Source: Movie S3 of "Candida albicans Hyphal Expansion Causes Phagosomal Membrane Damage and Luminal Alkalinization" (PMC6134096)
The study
The authors let mouse RAW 264.7 macrophages engulf C. albicans, then use live imaging to follow phagosomal pH, fungal growth and the state of the phagosomal membrane.

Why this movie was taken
It tests the effect of osmotic pressure from inside the phagosome, using a yeast-locked strain (cph1Δ/efg1Δ) that cannot form hyphae. Macrophage endosomes and lysosomes were preloaded with sulforhodamine B (SRB, red), a dye that does not normally cross membranes and reaches phagosomes by fusion. Top row: GPN, a dipeptide cut by cathepsin C into a product that cannot cross membranes (200 µM, added 1 h after phagocytosis). Bottom row: untreated control (HBSS buffer). Columns, left to right: SRB, transmitted light (DIC), merge. Spinning disk confocal, one image per minute according to the matching figure; total length is given as 25 or 30 min, and no clock is printed. Whether the first frame precedes GPN is not stated. Scale bar probably 5 µm, as in the figure. In the last frame the whole GPN row is black, including DIC: no image there.

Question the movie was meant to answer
Do the phagosomes and their SRB signal change over time with GPN, compared with untreated cells?

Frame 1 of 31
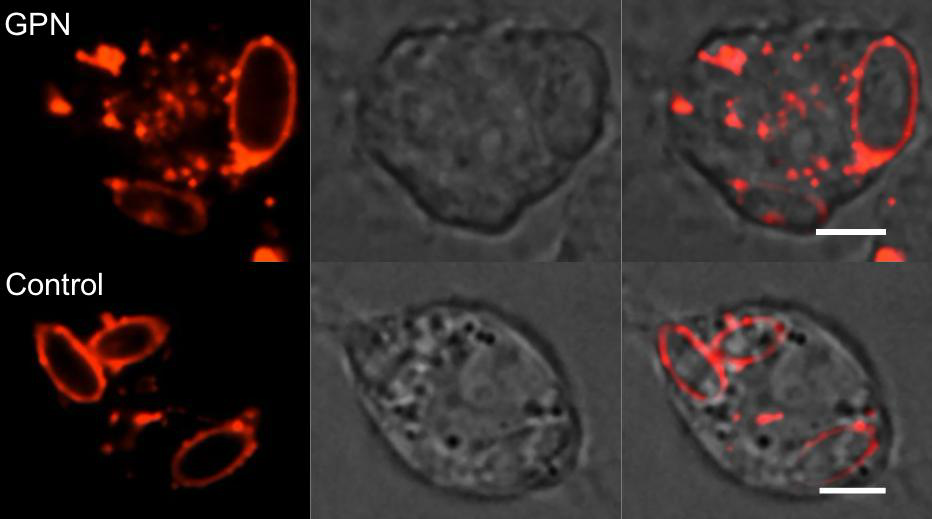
Each RAW 264.7 macrophage holds yeast-locked *C. albicans* in phagosomes, membrane compartments that mature by fusing with endosomes and lysosomes. Fusion delivers acid hydrolases, including cathepsin C, along with the preloaded SRB, so the dye reports both lysosomal delivery and whether the membrane still holds its contents. SRB outlines two yeasts in the GPN cell and three in the control: the dye fills the narrow space between phagosomal membrane and fungal wall, and the live yeast probably excludes it. The smaller GPN-row rim is the dimmer. The larger phagosome, about 8.5 by 4.4 µm, has a wider pool of SRB at one end, perhaps slack lumen or lysosomes clustered or fusing there. Separate puncta, more numerous in this cell than in the control, are endosomes and lysosomes not yet merged with a phagosome.

A haze in the GPN cell lies only where puncta crowd and is absent from other cytoplasm, so it is probably out-of-focus vesicles rather than leaked dye. These compartments look largely intact, whether or not GPN has been added yet. Because the strain cannot form hyphae, stretching by filament growth is removed. The design expects GPN to load the lumen with trapped cleavage product, drawing in water. That mechanism is disputed: in HEK cells GPN raised lysosomal pH without cathepsin C or detectable early rupture [PMC6382017]. The test is whether the phagosome then expands, takes in more membrane from lysosomes, or ruptures and loses its SRB.

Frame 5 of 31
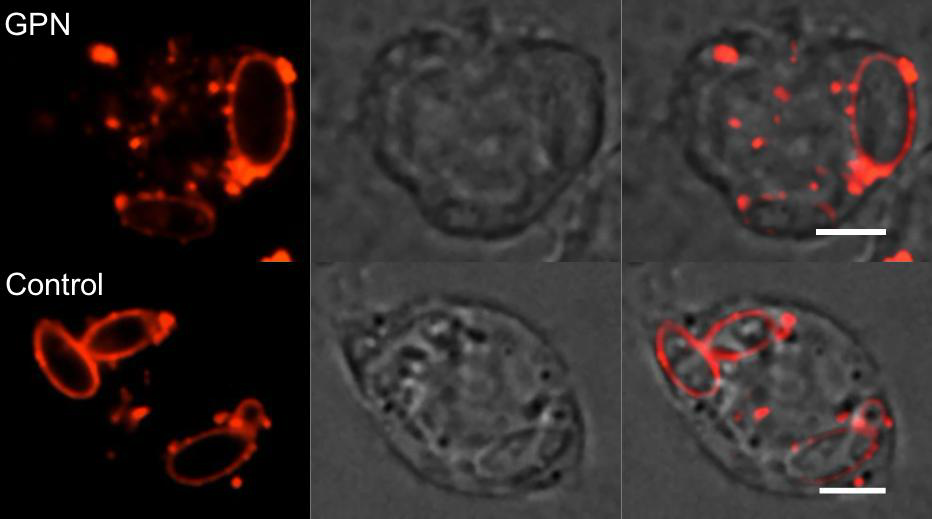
The GPN cell's phagosomes are still holding SRB, while its pool of separate endosomes and lysosomes shrinks. Most of the small puncta between the two yeasts fade or disappear over about four minutes, far faster than the control rims dim, so bleaching does not explain it. Some may have docked or fused: beads now line the large phagosome, a new bright body sits at its far end, and the lumpy dye at the opposite end persists, favouring clustered lysosomes over simple slack lumen. GPN has long been used to permeabilise lysosomes, and dye from such small compartments could be too dilute to see in the cytosol, but in HEK cells lysosomes kept small endocytosed dyes for at least 5 to 10 min in GPN [PMC6382017]. Movement out of the focal plane could contribute, since the macrophage also changes shape.

Neither GPN-row phagosome visibly swells, so any osmotic load is not yet expanding them. The control also gains dye-rich bodies beside its phagosomes, including a small ring with a dark centre that appears within a minute, too fast for bud growth and probably a vesicle or a bud coming into focus. Bodies gathering at phagosomes are therefore not specific to GPN; the loss of puncta is the clearer difference.

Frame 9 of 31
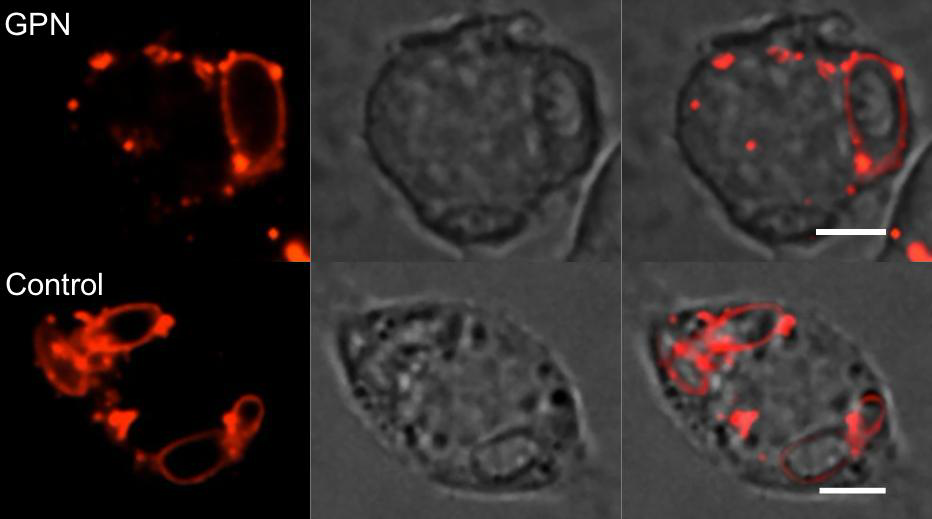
In the GPN cell, the smaller phagosome has lost its SRB rim although its yeast is still in place. The rim was already dim, vanishes within a minute and does not return over the next three, which fits rupture or leakage under osmotic load. A changed focal plane is a serious alternative: in that same minute the DIC sharpens, and one control phagosome turns from a clean ring into a speckled patch, as if its surface were being grazed. No cytosolic SRB appears, though released dye could be too dilute to see.

The larger phagosome keeps its dye and does not swell. Its yeast seems to stop short of the dye-rich end, so some slack lumen may exist there after all. Remaining puncta lie mostly along the cell margin below growing membrane ruffles. The central loss continues, but refocusing makes it weaker evidence for GPN.

Control phagosomes retain SRB, and the small ring persists as an elongated compartment, so it is not a passing vesicle.

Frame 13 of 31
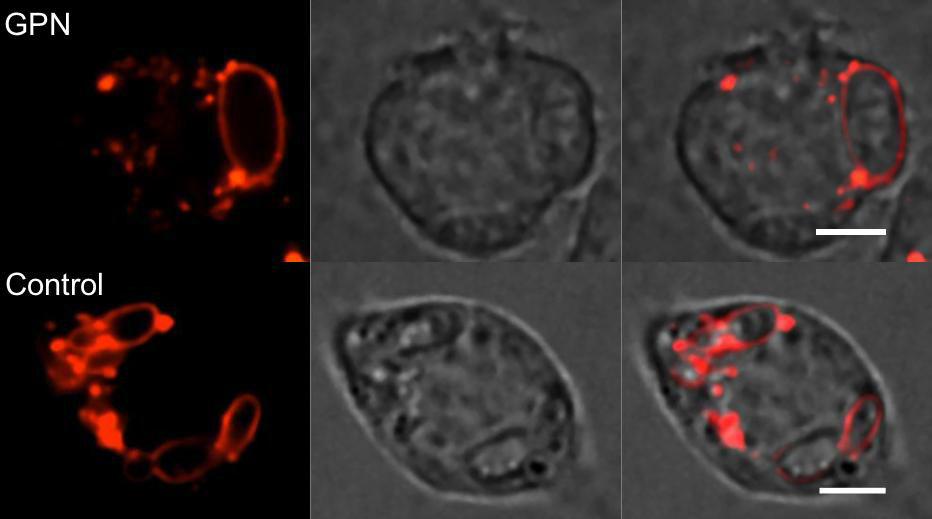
The GPN cell's larger phagosome regains its size and stays sealed. After narrowing slightly, its outline widens from about 4.0 to 4.2 µm and lengthens from 8.2 to 8.5 µm, roughly 9% more section area, which only returns it to where it began. Loose dye and beads along its rim give way to a smoother, convex oval, with a bright body at the base and small beads again at the opposite end. This fits docked lysosomes fusing, or a modest osmotic load taking up slack, but a more central optical section could explain it as well. Its continuous SRB rim argues against rupture.

The smaller phagosome stays without SRB while its yeast remains visible. That favours real dye loss, although a control phagosome also dims and becomes patchy around a persisting yeast, so a faint rim alone does not prove leakage. Puncta fade below the ruffles, but faint ones reappear centrally and near the larger phagosome; the earlier central loss was therefore not steady.

In the control, the elongated compartment opens into a longer ring and other dark-centred rings become clear, perhaps vacuoles or phagosomes seen at another level.

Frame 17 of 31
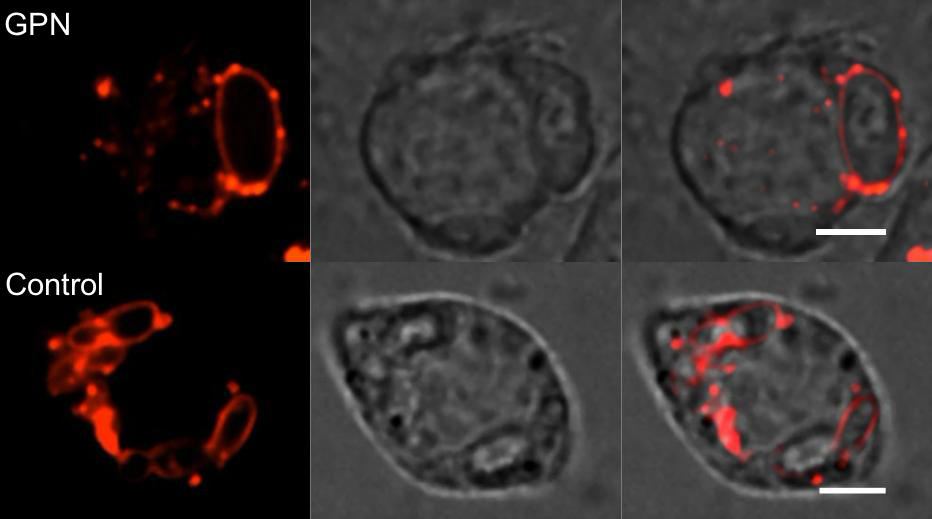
The GPN cell's larger phagosome remains sealed, keeps collecting dye-filled compartments and begins to lengthen slightly. Its oval grows from about 8.5 to 8.9 µm long at nearly constant width, some 8% more section area, rising almost steadily over these four minutes. That is small and could include docked material at the base or a changed section, but it is what a modest osmotic load, or membrane added by fusion, would produce. The rim stays thin and continuous, so no wide dye-filled gap opens around the yeast. Beads reappear along the outer side, and the bright body at the base becomes a row of beads, probably lysosomes docking or fusing. Nearby puncta form a short trail from that base by frame 17. In *Candida*-containing phagosomes stretched by growing hyphae, inserted lysosomes supply membrane that postpones rupture [PMC7713255]; the same could be happening here. The phagosome now bulges as a distinct lobe because the macrophage surface indents beside it.

The smaller phagosome still lacks SRB around its yeast. In the control, one phagosome's closed rim breaks into faint strands while its yeast stays visible, and puncta appear beside the neighbouring phagosome. Rim loss and docking thus both occur without GPN, through refocusing or ordinary remodelling.

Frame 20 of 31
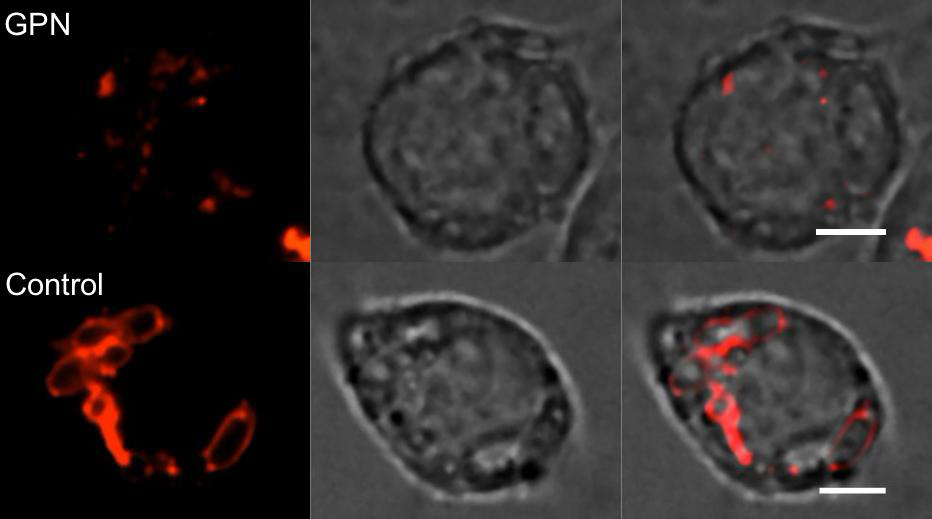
The GPN cell's larger phagosome abruptly loses its SRB, plausibly by rupture. Its rim is closed and bright through frame 19, then rim and the haze across the yeast are both gone a minute later, while the yeast still sits in place. That is too sudden for bleaching or a slow leak, and surviving puncta and the bright neighbouring compartment show that SRB was still detectable. Most rim beads vanish too, so many may already have shared the phagosome's lumen; only faint remnants stay near its base. The outline holds steady at about 8.9 by 4.4 µm until the loss, so there is no sudden ballooning, and pressure may have met a membrane with little slack left. Released dye is not visible in the cytosol, probably diluted.

The macrophage's notch disappears in the same minute and the DIC focus shifts, so refocusing is a serious alternative. The control shows why the yeast's outline does not settle it: by frame 20 the lone control yeast has also lost its SRB rim, down to a few puncta, while its DIC outline remains. That loss was piecemeal over several minutes, unlike the one-minute disappearance with GPN.

The clustered control phagosomes and the separate compartment beside the lone yeast keep their SRB, and one dye-filled body opens into a ring.

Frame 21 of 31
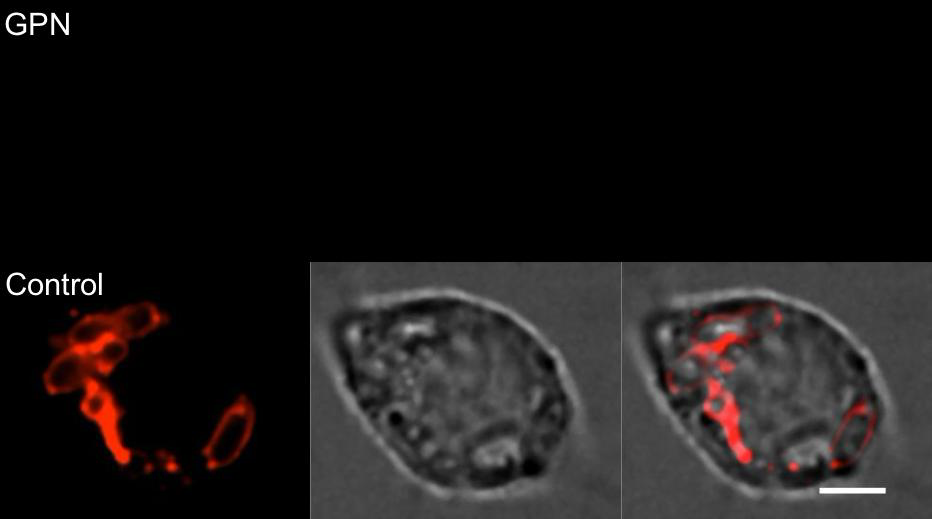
The control macrophage barely changes in this minute: its clustered phagosomes still hold SRB, so these membranes mostly remain sealed. The lone yeast still has no SRB rim, only a few puncta near it, although its DIC outline is plain. The closed ring beside it belongs to the separate elongated compartment that adjoined its end earlier. Without GPN, such a rim loss is more easily explained by the optical section having moved off the dye-filled gap than by rupture, but this frame cannot tell. The other dye-filled body and its ring persist, and the slight dimming of the uppermost rims and the shifting puncta are within the control's usual variation.

The GPN cell can no longer be followed: its SRB and DIC images both go black, so the recording has ended and this says nothing about dye release or cell death. The larger phagosome's abrupt SRB loss therefore rests on one frame, alongside a focus shift, and whether it would have resealed or refilled by fusion is unknown. The smaller phagosome's longer-lasting loss is better supported, though its rim was dim beforehand.

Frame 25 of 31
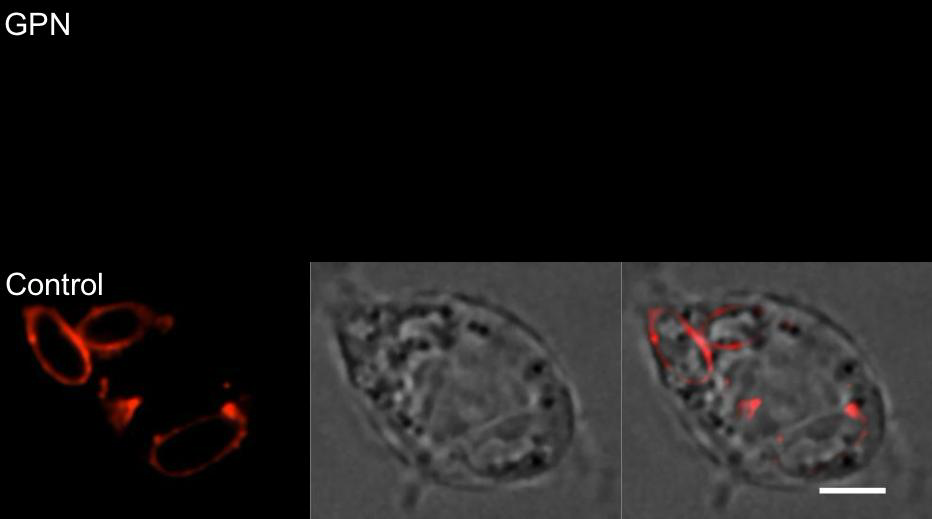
The control macrophage's phagosomes still hold SRB. By frame 25 three of them show closed, thin rims around dark centres, including the lone yeast, whose rim had been missing: it had not lost its dye, it was out of the optical section. Their sudden larger outlines are not swelling: through frame 24 the pattern changes little, then within one minute every rim, the vesicle cluster and the DIC contrast at the cell edge change together. The new section closely resembles the opening one, with the same three-rim arrangement and nearly the same sizes; the clustered phagosome seen end to end is about 6.0 by 2.9 µm, against 5.7 to 6.1 by 2.8 to 2.9 µm at the start. These membranes have therefore stayed sealed for 24 minutes, with rims dimmer in a way that suits bleaching.

The dye-filled body with a ring changes a minute earlier: its ring widens while its tail thins, perhaps as a vesicle rounds up, though a small focal drift could do the same. Only a wedge of dye remains nearby in the new plane.

Refocusing alone can thus remove and restore a whole rim while its yeast stays visible, which weakens the case that the GPN phagosome ruptured at frame 20, where the focus also shifted.

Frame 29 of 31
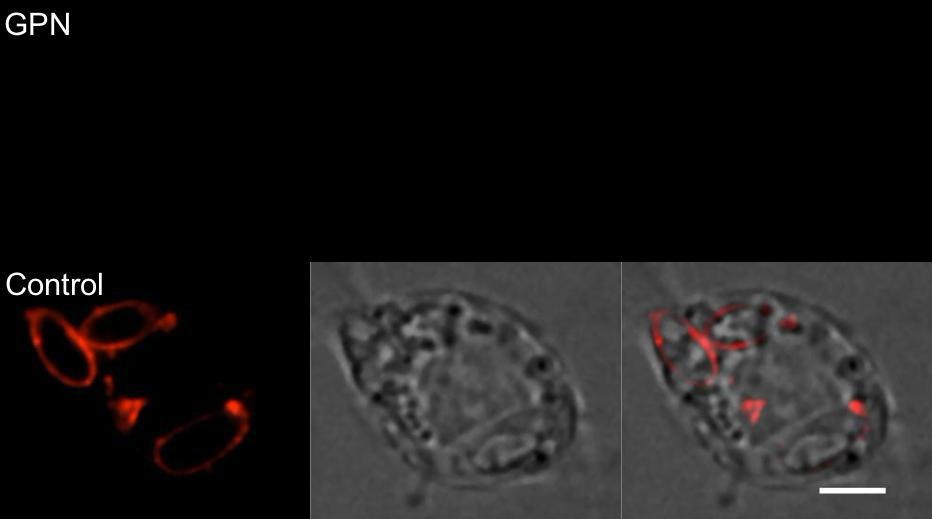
The control macrophage's three phagosomes stay sealed and steady in size. Each keeps a closed SRB rim around its dark yeast for these four minutes, though the lone yeast's rim is faint along one side by frame 29. Neither the rims nor the narrow dye-filled gaps widen, so nothing suggests water entering the lumen. Yeast growth would probably be too slow to stretch the membrane noticeably over this time.

Dye-rich bodies stay against the phagosomes, including one at the end of the lone yeast's compartment, consistent with docked lysosomes. The knob beside the upper phagosome fades for two minutes and then returns, and the wedge of dye narrows and broadens again, more like slight focal drift than fusion or leakage. The wedge's faintly hollow look at frame 29 could be a small cluster of vesicles.

Drift of this size alters small bodies but not whole rims, so only a larger refocus could mimic the GPN phagosome's loss at frame 20.

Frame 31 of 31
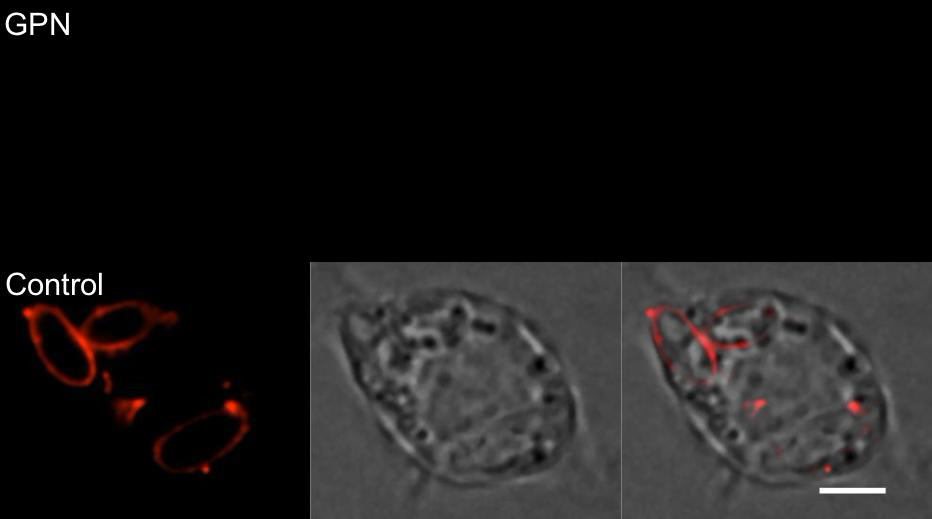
The control macrophage ends the recording with all three of its visible phagosomes still sealed and no larger: each keeps a closed, thin SRB rim. Small dye-filled bodies keep changing around them. A bead on the lone yeast's phagosome brightens and fades within two minutes, another appears on its underside, and a separate punctum persists nearby. These are probably endosomes or lysosomes touching or moving past the membrane; fusion itself is not resolved.

The lone yeast's DIC outline blurs by frame 31 while its SRB rim stays closed, so the two signals need not change together, and a visible yeast says little about whether its rim is in the section.

Overall, both GPN-row phagosomes lost their SRB rims, the larger after lengthening by only about 5%, whereas three SRB-filled phagosomes persisted in the control to the end. That fits osmotic rupture of a membrane with little slack. But there is one cell per condition, the focus shifted at both losses, and one control rim vanished and returned with focus alone, so rupture remains plausible rather than shown.

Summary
Macrophage phagosomes fuse with endosomes and lysosomes, gaining hydrolases, membrane and SRB; the dye lines the narrow gap around each yeast while the membrane holds. The design expects GPN to be cleaved inside by cathepsin C, trapping product and drawing in water, though this mechanism is disputed [PMC6382017]. Times are minutes from the first frame, at one frame per minute.

In the GPN cell, many separate puncta faded within about 4 min. The smaller phagosome lost its already dim rim between 4 and 5 min and stayed without it. The larger one kept a closed rim, narrowed slightly to about 9 min, then lengthened from 8.1 to 8.9 µm while gathering dye-filled bodies, ending only about 5% longer than at the start. It lost its rim between 18 and 19 min. Its rim had dimmed by about a third before that, comparable with the control's bleaching. Recording of this cell ended there.

Control phagosomes dimmed, broke up or changed shape as the focus moved, and the lone yeast's rim was absent from about 19 to 23 min. All three rims were closed from 24 to 30 min, close to their starting sizes and arrangement, so they had stayed sealed without appreciable swelling.

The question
Partly. With GPN, both phagosomes lost SRB while yeast outlines remained, the smaller between frames 5 and 6, the larger between frames 19 and 20. The larger enlarged only slightly first, with no wide lumen opening around its yeast. Untreated phagosomes still held SRB at frame 31, well after the GPN losses. This fits osmotic rupture, perhaps with little stretch because the membrane had little slack.

It is not proof. There is one cell per condition, focus shifted at both losses, released dye was never visible in the cytosol, and the larger phagosome's loss rests on one frame. The control's lone yeast lost its rim and regained it through focus alone while its outline stayed visible. The GPN losses differ mainly in speed, each within one minute, and the smaller one in never returning over the next 14 min.

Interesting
1. The GPN cell's larger phagosome, with more attached lysosomes, kept SRB about 14 min longer than the smaller. Lysosome fusion may supply membrane or repair; in phagosomes stretched by *Candida* hyphae, blocking it brings SRB leakage forward [PMC7713255]. Low confidence here, from two phagosomes. Test: image z-stacks with a membrane marker and galectin-3, a rupture reporter, while blocking lysosome fusion.

2. The GPN cell's central puncta declined before its larger phagosome lost dye. Small lysosomes may leak first, leaving fewer to fuse, although GPN left small endocytosed dyes in HEK lysosomes for at least 5 to 10 min [PMC6382017]. Low confidence, because faint puncta returned and focus changed. Test: follow LAMP1-labelled lysosomes in three dimensions with galectin-3, with and without a cathepsin C inhibitor.

3. The control cell carried an elongated dye-filled compartment ending in a ring (frame 20). It could be a tubular lysosome, a tubule leaving a phagosome, or a phagosome cut obliquely. Its presence is fairly certain in those frames, its identity is not. Test: z-stacks with LAMP1 and a fungal wall stain, then microtubule depolymerisation.

